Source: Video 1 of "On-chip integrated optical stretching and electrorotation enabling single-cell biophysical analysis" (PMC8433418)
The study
The authors build a microfluidic chip with two opposing optical fibres and four 3D electrodes, meant to hold, stretch and rotate single suspended cells so that mechanical and electrical properties can be measured on the same cell. Five human cell lines are used.

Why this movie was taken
It is part of the basic description of how the chip handles a cell with laser light. The cell is an untreated MCF7 cell (breast cancer line), detached with trypsin and suspended in a low-conductivity sucrose buffer. It is unlabelled and seen by transmitted light on an inverted microscope; a filter in front of the camera removes 980-nm laser glare. Single view: the main channel carries the flow, and the two fibres face each other across it, apparently the dark-edged structures at left and right. The blue arrows are not explained, but probably mark flow direction. The camera works at 30 Hz; playback speed and scale are not given. Fibre diameter is 125 µm.

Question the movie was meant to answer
How does a cell carried by the flow move when it comes near the region between the two fibres, and does its motion change there?

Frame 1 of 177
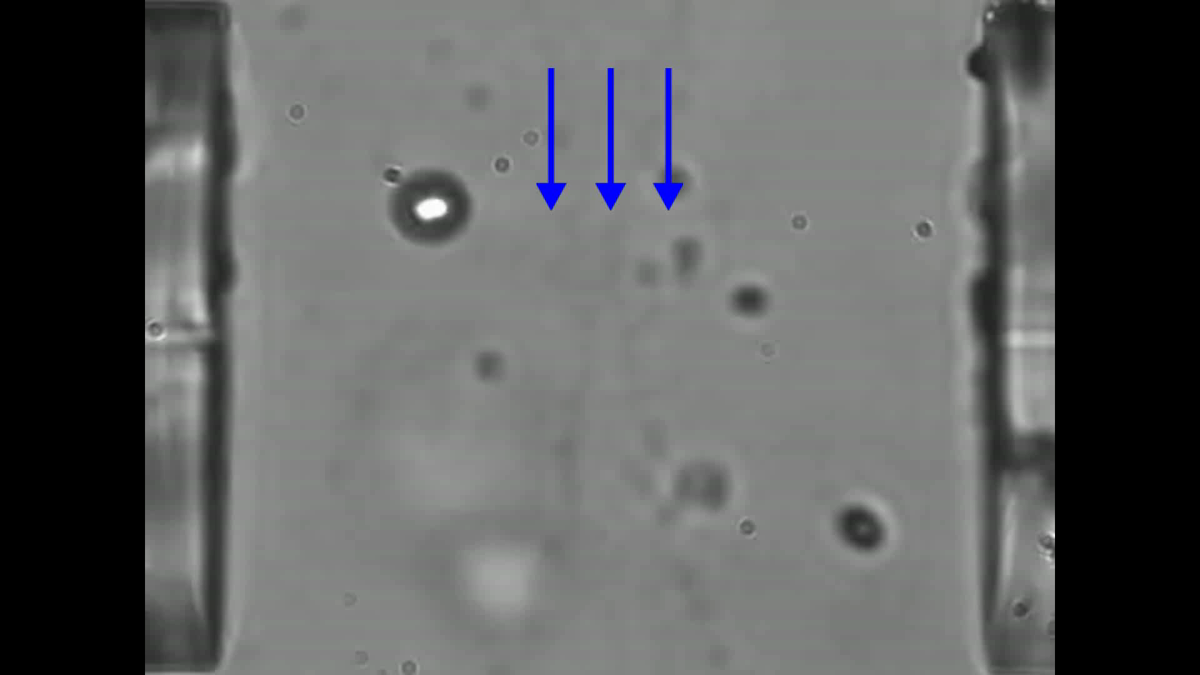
A trypsinised MCF7 cell in suspension behaves as a soft, nearly spherical body. Having lost its attachments, it no longer pulls on a substrate, and cortical actomyosin tension typically rounds it up. The round object with a dark rim and bright centre is probably this cell, acting as a small lens because it refracts more strongly than the sucrose buffer. Taking the dark-edged structures as the 125-µm fibres, it is about 15 µm across, plausible for MCF7.

Flow drags the cell along the channel, while light from the two fibres can act on it through its higher refractive index. In dual-beam traps generally, the intensity gradient draws a cell toward the beam axis, and opposing scattering forces balance it between the fibre faces. At higher power, momentum transfer at the surface can stretch the cell against its cortex and cytoskeleton. This movie probes the first step: whether light redirects or slows a drifting cell.

The cell now lies about 25 µm upstream of the presumed fibre axis and nearer one fibre than the other. Its outline is round, with no obvious elongation or blebbing. One frame cannot reveal its speed, whether the laser is on, or whether the cell is viable. The smaller particles, probably debris, may help trace the flow if they are suspended rather than stuck to the chip.

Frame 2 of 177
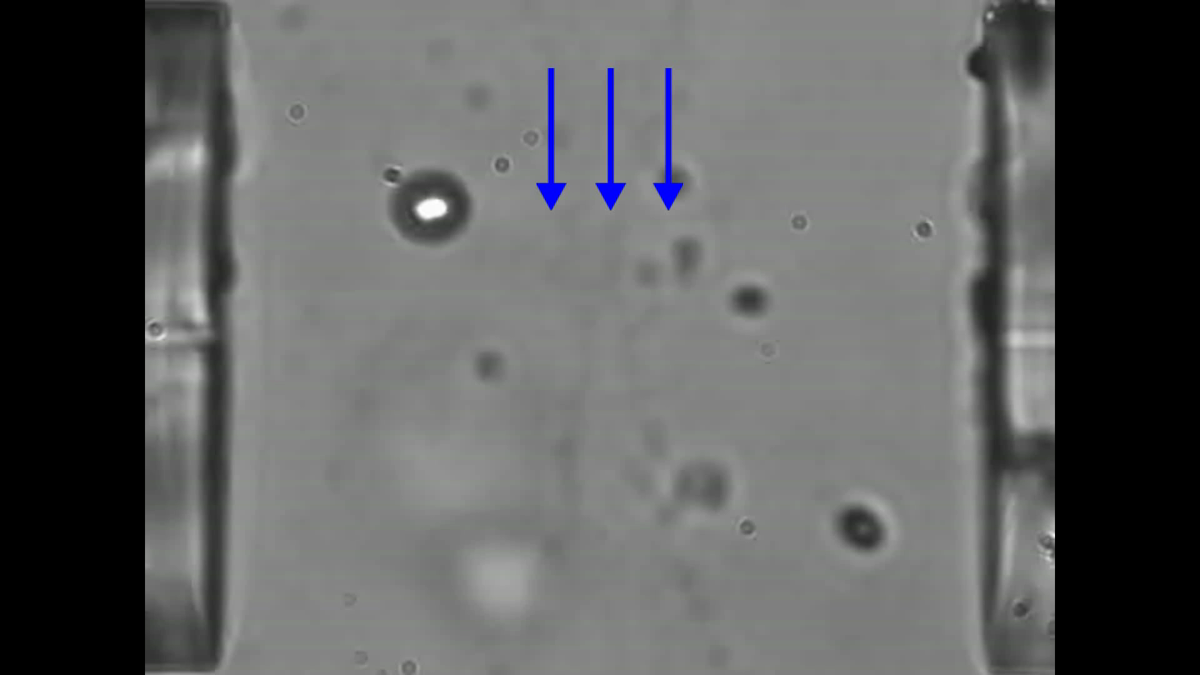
The presumed cell does not visibly move or change shape over this single frame step, and the smaller particles around it also keep their positions. If these are consecutive 30-Hz exposures, about 33 ms apart, a shift of one pixel (roughly 0.2 µm) would mean only about 6 µm/s, so anything much faster should show. The stillness is not evidence of optical trapping. The object sits well off the fibre axis, and particles scattered across the channel are equally still, which fits very slow flow, material stuck to the chip, or a repeated video frame.

This also weakens my earlier identification. The thick dark rim and intense centre indicate strong refraction, so the object could be an adherent bubble or droplet, and the drifting MCF7 cell may not have come into view yet. Sustained motion relative to the other particles would help settle this.

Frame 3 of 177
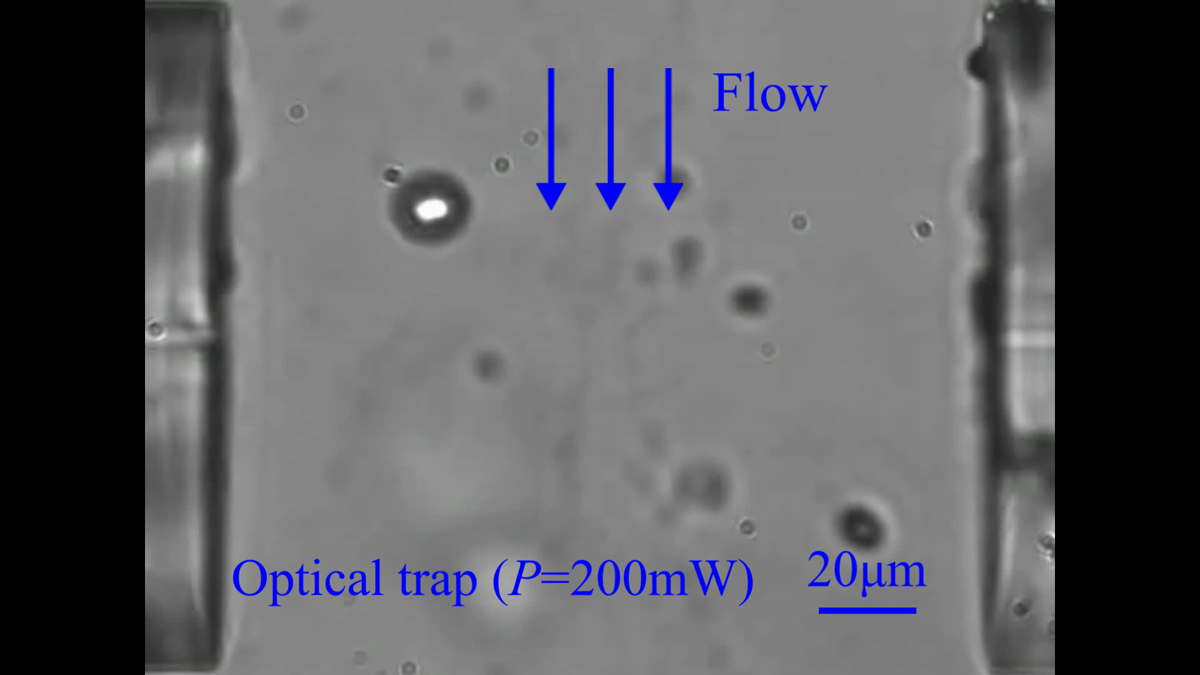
No object has visibly moved or changed shape, so the interval shows neither drift nor capture of a cell. The new labels confirm that the arrows mark flow and state a trap power of 200 mW, though not whether that is per fibre or when the light is on.

The scale bar makes the candidate cell about 16 µm across, lying roughly 27 µm upstream of the fibre axis. Beams from typical single-mode fibres would probably be only about 7 µm in radius midway across this gap, so a cell here should feel little optical force. If it were suspended, flow should carry it onward until its edge enters the beam, where its higher refractive index would draw it toward the axis. Its stillness, shared by all the particles, therefore says nothing about trapping. An adherent bubble or droplet, or a paused title sequence, remains possible.

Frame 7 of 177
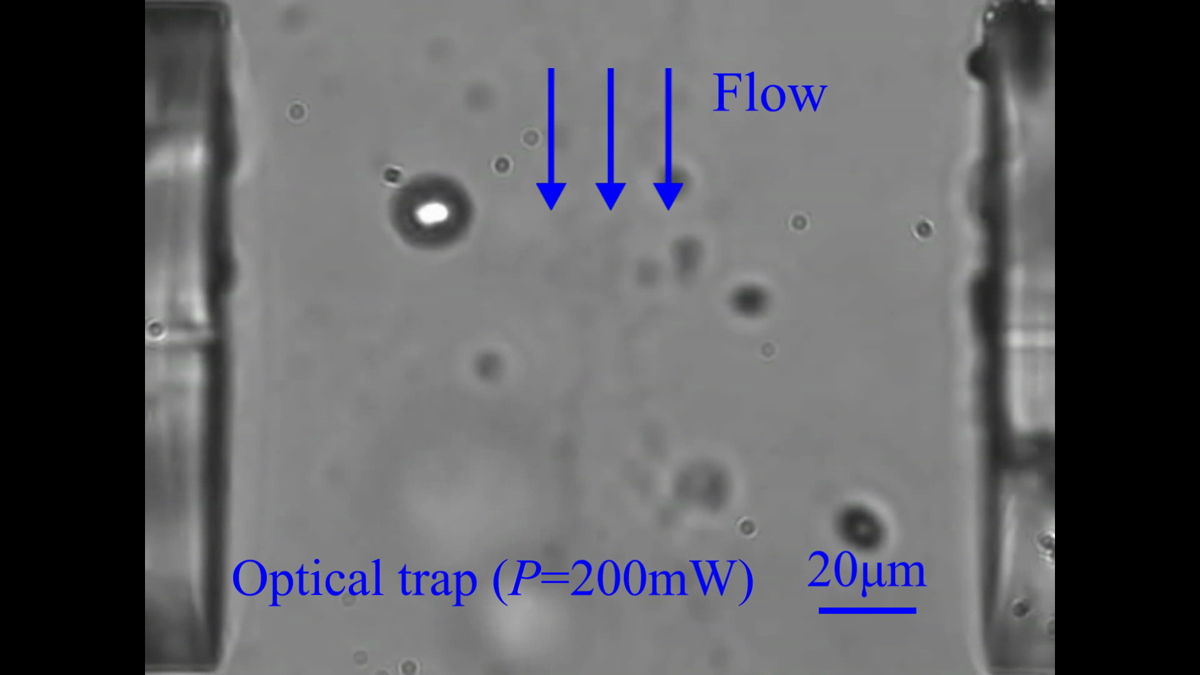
The flow is now carrying the presumed MCF7 cell slowly toward the fibre axis: it advances about 0.7 µm downstream, while the small particle at its rim and the others in focus stay put. This corrects my suggestion that it might be an adherent bubble or a paused sequence: the body is mobile, and the still particles are probably stuck to the chip, so they do not trace the flow.

If playback matches 30 Hz, the cell moves at roughly 5–6 µm/s. Two broad, blurred bodies farther downstream, perhaps cells at another height, shift several times farther. That would fit pressure-driven flow, which is slowest near walls, with the cell probably travelling close to the chip floor.

The cell stays round, and its centre is still about 26 µm from the axis, so drag alone can explain its motion. Drag at this speed should be only about a piconewton, so even a modest optical pull would show as acceleration.

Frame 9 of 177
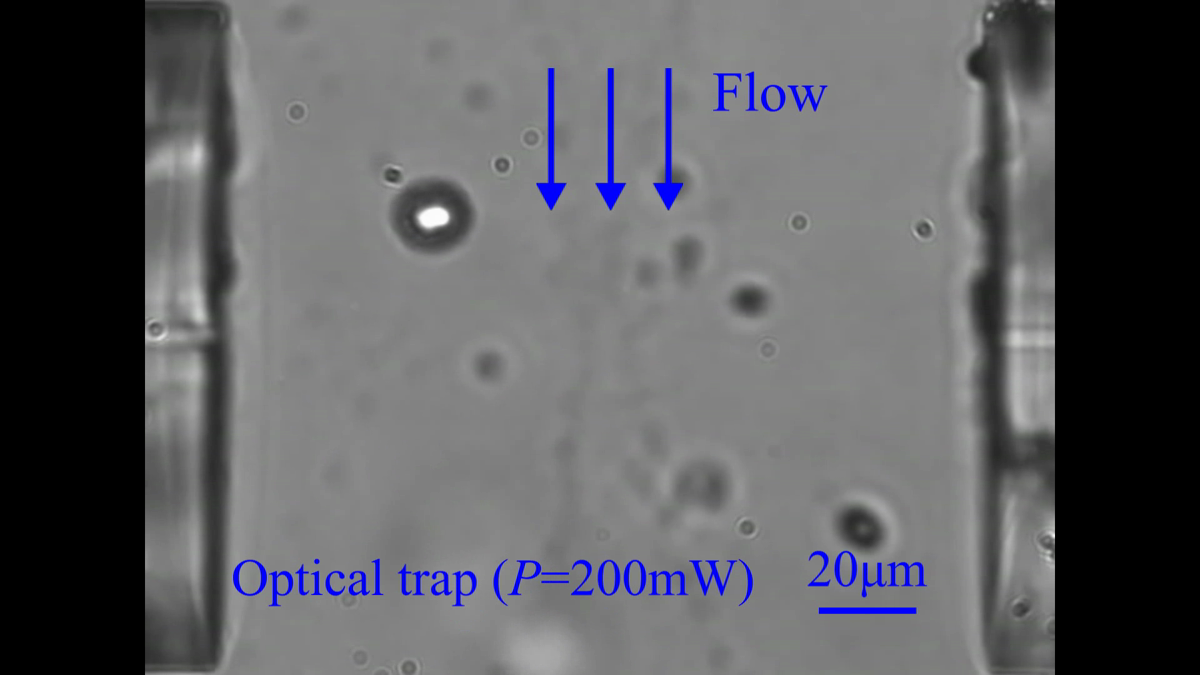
Flow keeps carrying the cell toward the fibre axis, advancing it another 0.9 µm or so over two frames with almost no sideways shift. A gap is opening between its rim and the small stuck particle behind it, so the cell was not tethered there.

The first of these two steps is about twice the second for the cell, as if a camera frame were missing from playback. Counting it, the cell moves at roughly 9 µm/s for a 30-Hz camera, against about 6 before. I would not call that optical attraction: the earlier average probably included held or slowed frames at the start, and the shifts are only a few pixels. The cell's centre is still about 25 µm from the axis and its leading edge about 17 µm away, probably outside most of the light, and it shows no visible stretching.

One blurred body farther downstream moves about 7 µm in the same time, still much faster than the cell. This supports different heights in a sheared flow, with the cell in a slower layer, probably near a wall.

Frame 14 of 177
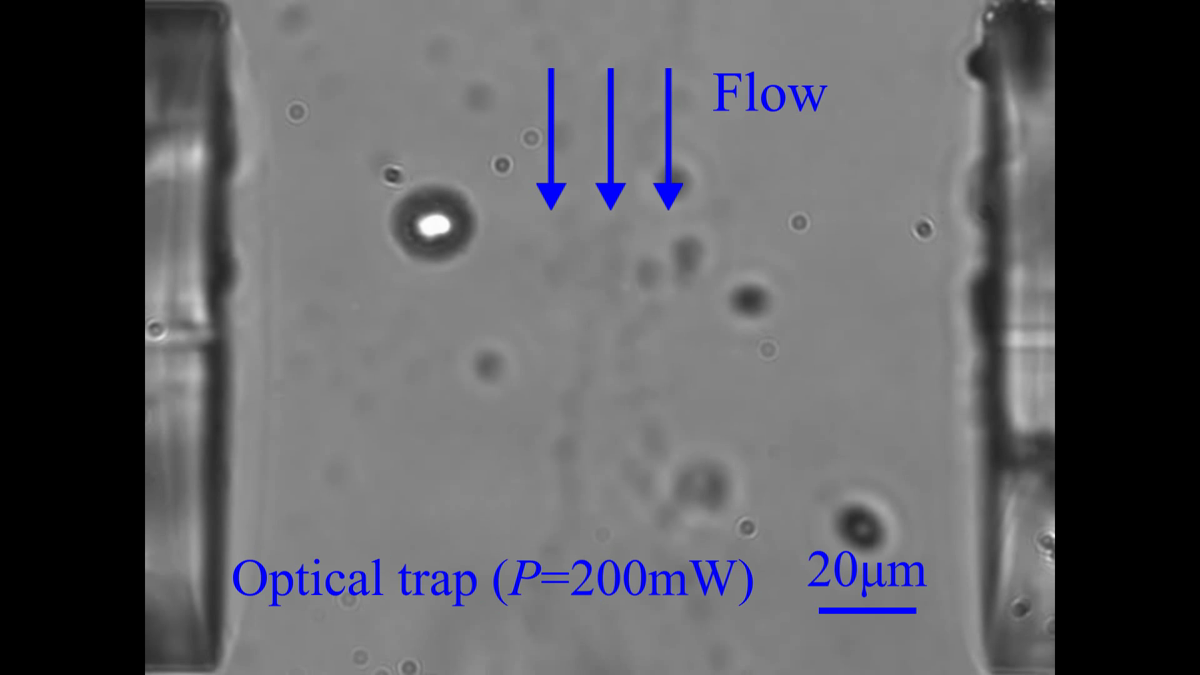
The flow still carries the cell toward the fibre axis at a nearly constant pace, with little sign yet that light is helping or hindering it. The cell advances about 1.6 µm over five frames in similar small steps apart from one double step, which again looks like a missing camera frame. Counting it, the speed is roughly 8 µm/s, matching the previous 9 within measurement error, so there is no continuing acceleration.

The cell's centre is now about 23–24 µm from the axis and its leading edge about 15–16 µm. A steady approach without sideways drift is what viscous drag alone should give: at this scale inertia is negligible, so any added optical force would immediately change the speed. The rim stays round, giving no sign that shear or light is deforming the cortex.

A broad, blurred body downstream leaves the view during this interval, again outpacing the cell and fitting faster flow at another height. The in-focus particles remain fixed, probably stuck to the chip.

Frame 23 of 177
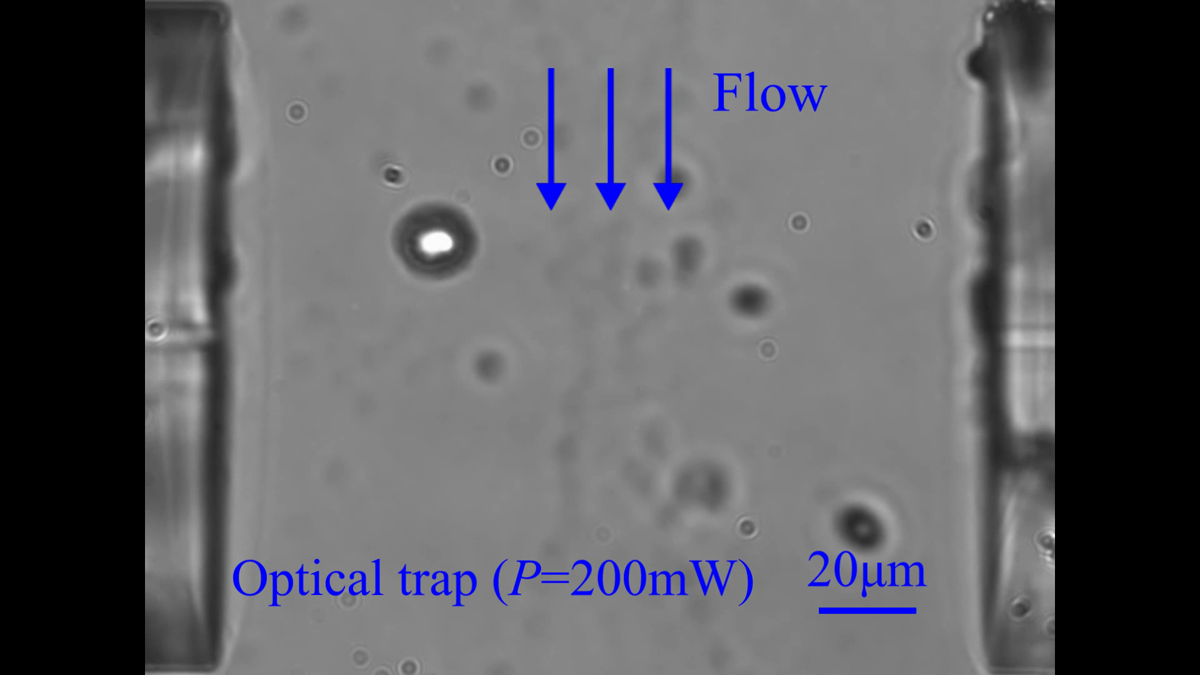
The flow is still bringing the MCF7 cell toward the fibre axis, and drag alone can explain its motion. It advances about 3.5 µm over nine frames. A step of nearly double length now recurs every fifth frame, so playback probably omits one camera frame in six. Counting the missing frames, the cell moves at roughly 10 µm/s if the camera ran at 30 Hz, against about 8 before. That difference is too small to call optical attraction.

The cell's centre is now about 20 µm from the axis and its leading edge about 12 µm. Its edge is probably reaching only the weak outer tail of the light. It also shifts some 0.4 µm away from the nearer fibre; a slanting streamline could do this, as could a faint scattering push, but the shift is near the measurement limit.

The outline stays nearly round, while the bright centre changes shape slightly. The cell may be rolling in sheared flow or changing height a little, so this is not evidence of stretching.

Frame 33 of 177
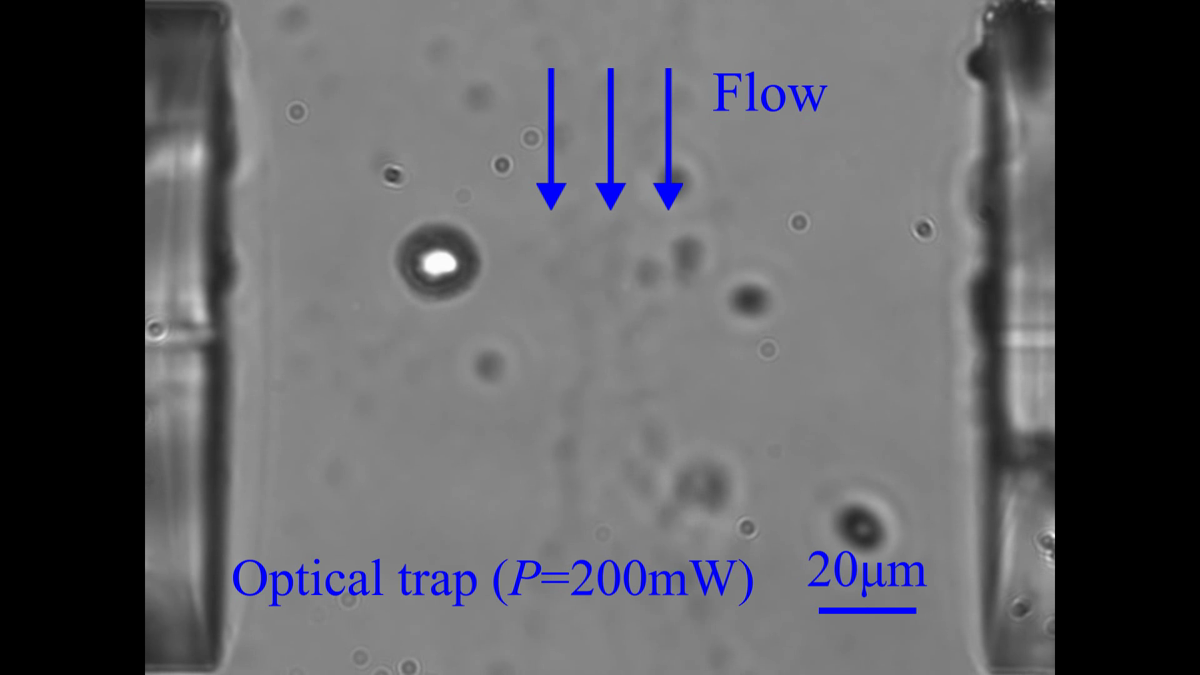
The flow carries the MCF7 cell to where its leading edge may be starting to meet the light, but a pull toward the axis is not yet clear. The cell advances about 4.2 µm over ten frames, roughly 10–11 µm/s once the omitted camera frames are counted, against about 10 before. Apart from the regular double steps the pace is steady, so drag still suffices. Its centre is now about 16 µm from the axis and its leading edge about 8 µm.

The cell also drifts another 0.6 µm or so away from the nearer fibre, in much the same proportion to its advance as before. That suggests a slanting streamline. It weakens my suggestion of a scattering push: this far off axis, the farther fibre's more widely spread beam would probably dominate and push the cell the opposite way.

The rim stays nearly round, so neither flow nor light is visibly stretching the cortex. The bright centre still varies slightly, which fits slow rolling but does not prove it.

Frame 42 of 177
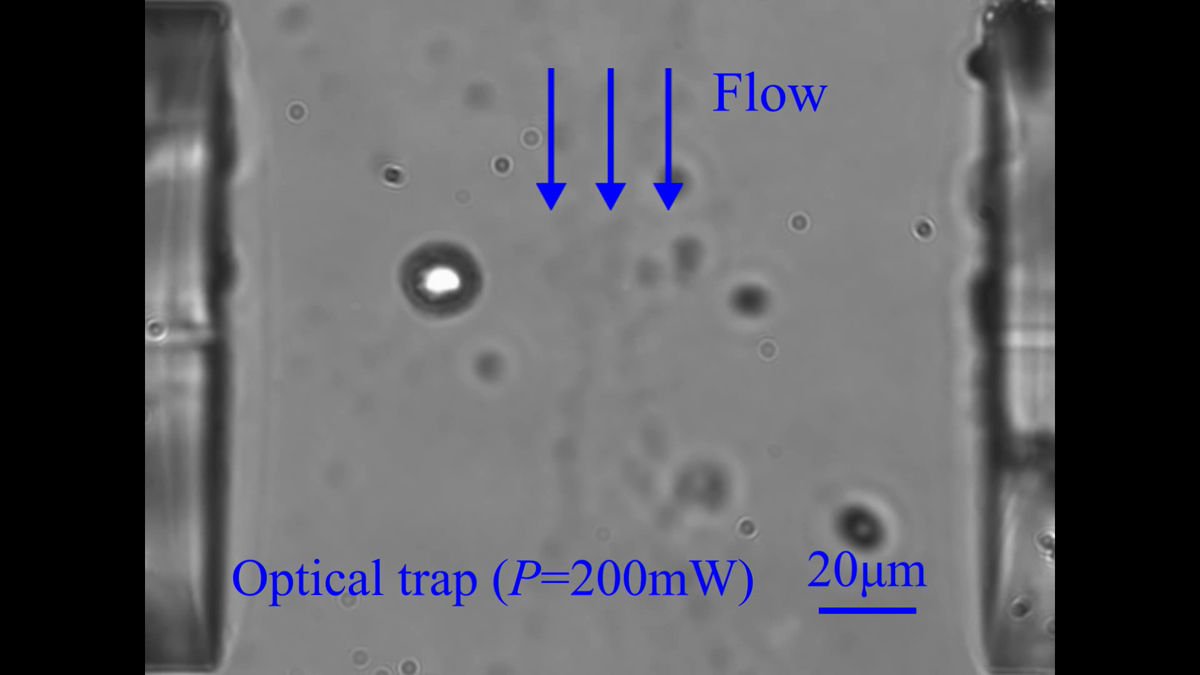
The MCF7 cell is still behaving as a passive body in the flow, although its leading edge has reached the zone where light should begin to act on it. It advances about 3.6 µm in nine frames, roughly 11 µm/s once the omitted camera frames are counted, so it keeps the previous pace and shows no pull. Its centre is now about 12 µm from the axis and its edge about 4 µm.

Drag at this speed is only about 2 pN, so a modest optical force should already show as acceleration. Its absence suggests the light reaching the cell is still weak: the overlap may involve only the beam's tail, the cell may travel above or below the axis, or the laser may be off.

Sideways drift keeps the same proportion to the advance, again favouring a slanting streamline. The rim remains nearly round, with no visible stretching.

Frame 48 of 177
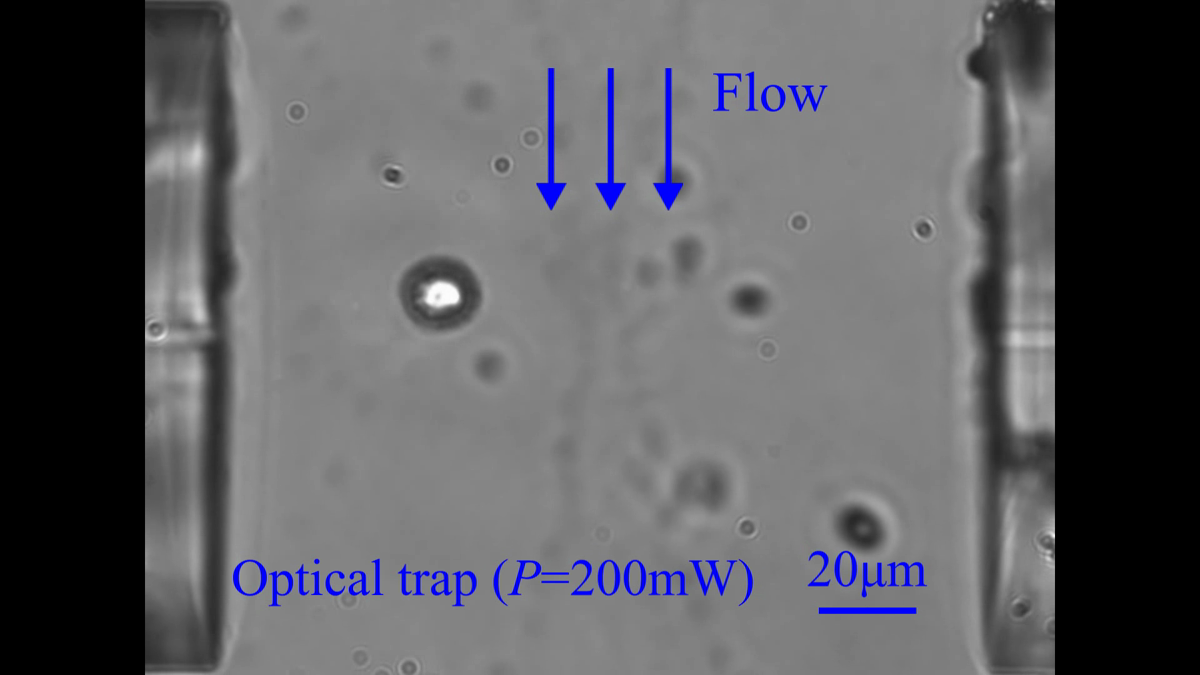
The MCF7 cell is still carried by the flow alone as far as its speed shows. It advances about 3.0 µm over six frames, but this stretch contains two of the double steps that mark omitted camera frames. Counting them, it moves at about 11 µm/s, unchanged from before, so there is no optical pull yet. Its centre is now about 9 µm from the fibre axis, and its leading edge is within 1–2 µm of it.

A broad, very faint and strongly defocused body, probably a cell at another height, sweeps in from upstream at well over 100 µm/s and comes up beside the slow cell. It shows how much faster the fluid moves at other heights, and that the MCF7 cell is still in a slow layer, probably near a wall.

The cell's drift away from the nearer fibre has stopped, and it may have moved back by about 0.2 µm. The streamline may have straightened, or the farther fibre's wider beam may be pushing back on the cell's edge, but the difference is only a pixel or so. The outline stays nearly round, so the cortex shows no visible stretching.

